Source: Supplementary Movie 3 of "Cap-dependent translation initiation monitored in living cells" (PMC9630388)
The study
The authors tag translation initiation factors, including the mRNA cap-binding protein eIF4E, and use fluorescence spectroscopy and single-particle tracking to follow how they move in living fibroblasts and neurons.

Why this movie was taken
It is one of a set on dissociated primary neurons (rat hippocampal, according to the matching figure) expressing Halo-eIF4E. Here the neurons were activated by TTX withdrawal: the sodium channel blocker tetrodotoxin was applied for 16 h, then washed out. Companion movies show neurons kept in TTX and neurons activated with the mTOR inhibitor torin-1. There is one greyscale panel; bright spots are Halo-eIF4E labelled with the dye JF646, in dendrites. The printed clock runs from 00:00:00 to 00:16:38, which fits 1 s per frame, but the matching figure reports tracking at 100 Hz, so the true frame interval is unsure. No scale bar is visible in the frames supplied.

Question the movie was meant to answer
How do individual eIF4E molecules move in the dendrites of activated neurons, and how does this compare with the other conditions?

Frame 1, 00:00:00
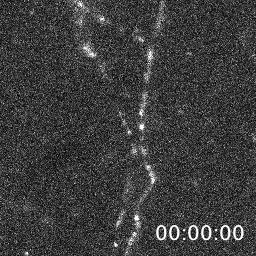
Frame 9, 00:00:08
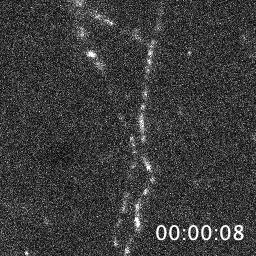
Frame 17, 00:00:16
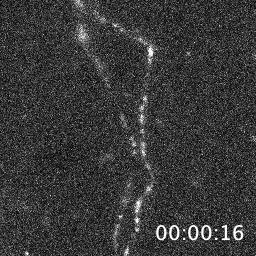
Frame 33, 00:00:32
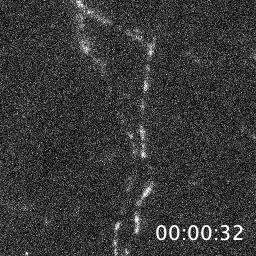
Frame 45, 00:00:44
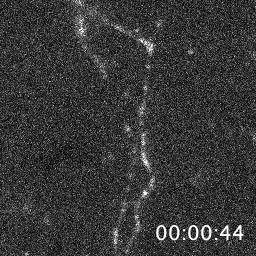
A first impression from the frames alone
A soft off-dendrite patch persists and briefly stretches into an oblique line: a possible third neurite just out of focus. Seen: a dim, broad patch recurs at the same place in sampled frames from the start to 00:11:24, unlike the sharp stuck spots. At 00:07:08 and 00:07:36 signal leads from it up an oblique line, like molecules outlining a thin process. It is still visible after much of the lower dendrite has gone dark. The notes describe only isolated stray label outside the dendrites. Inference: a third, slightly defocused process could hold its own eIF4E pool, and weaker illumination or resupply could slow its loss. Cell debris or a glial process could look similar.

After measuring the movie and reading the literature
Off-dendrite patch looks like stuck label, not neurite
In this one movie a faint spot beside the dendrite stays fixed and then switches off in one sharp step, and the short 'line' that briefly seems to grow from it is two separate faint blobs lighting up nearby, with no hidden nerve branch detectable in this channel.

What could not be tested comes first. There is no membrane marker, refocus or dye-only control, so what the label sits on is unknown. One test went against the simplest reading: two long-lived transients overlapping beside the patch is unlikely by chance (0.027 by shuffling 23 background tracks), although the place was chosen after the event was seen.

The patch is real: one spot, in one movie. It sits at (195,183), holds its position to 0.18 px, and disappears in a sharp step at frame 697. Its brightness before that moves between three levels (25.4, 21.6, 29.1), so I no longer claim one steady molecule. It does not fade smoothly as the dendrites do (63 to 11), so persistence needs no resupply. It is no wider than three other fixed background spots.

The oblique feature is real but is not a continuous line. A second blob, 18 px away, is on in frames 401-481 and stays in place; a third, weaker one lies between from about 405 to 510. They merge by eye at frames 429 and 457. Their traces in the kymograph are nearly vertical, not molecules travelling along a track.

The first reader's refuting test is met. Projections show a blob without a line. Along the event axis, beyond the spots and outside the event, contrast is 0.04 grey levels (null 0.02 ± 0.41), against 14-23 for three known neurite segments. A strip along the axis holds 3 spot detections outside the event; six shifted strips hold 1-12; a same-size strip on a real neurite holds 185. A process with under about 6% of a neurite's signal would still be missed.

Stuck label outside the dendrites is therefore the best reading (87%), either chance neighbours or, given the clustering and the patch widening in frames 455-490, several molecules on one small piece of debris. A hidden process keeps about 7%.

Fixed off-dendrite spots occur in both other movies opened; the oblique feature was not sought there. Fig. 5c shows this field with nothing drawn at the patch; Fig. 6, the supplement text and Reporting Summary add nothing. The nearest opened paper is PMC3774629: non-specifically bound dyes give immobile spots that bias tracking. This is one more likely example, with nothing new left.

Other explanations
(1) Debris or membrane fragment with several molecules, about 35%: explains clustering in time (p 0.027), patch levels and widening; against, all remaining patch signal ends together at frame 697. Cannot be separated from chance neighbours here. (2) Defocused third neurite or glial process, about 7%: for, blobs roughly in a row with weak light between them in some frames, and the same clustering; against, no line, 3 spots against 185 on a real neurite strip, step loss. A process with under about 6% of the lower-left neurite's signal (0.76 of 13.7) would be missed. (3) One freely drifting particle, about 2%: patch and second blob coexist and hold place. (4) Display, encoding or drift artefact, about 4% with anything else: fixed spots hold to about 0.2-0.3 px.

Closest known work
PMC3774629 (opened, passages): non-specifically bound dye conjugates give immobile spots that bias single-molecule tracking. Same: immobile stray emitters, red dyes included. Differs: EGFR affibody conjugates under TIRF, not JF646-HaloTag in neurons. PMC9630388 (source, opened): plots off-dendrite tracks in Fig. 5b without discussing them in the passages read. PMC10951920 (title and abstract opening only): MBP tracking in oligodendroglia; not the same. Nothing is left as new beyond this one example.

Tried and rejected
Mean, maximum and SD projections for a line: none through the patch. All-angle ray search: maximum 1.0, none in the event direction (null SD 0.8); real neurites 12.6 and 18.7. Gradual decay: rejected for a step. Perfectly constant single level: rejected on recheck, three levels. Drifting single particle: rejected. Traffic along the axis outside the event: 3 spots, shifted strips 1-12, neurite strip 185. First background rate (1.26 per 20-px circle) included dendrite-edge tracks; with a better mask it is 0.67 (23 tracks). Side branch at the upper-right spot: no clear line, though that spot slides horizontally; not pursued.

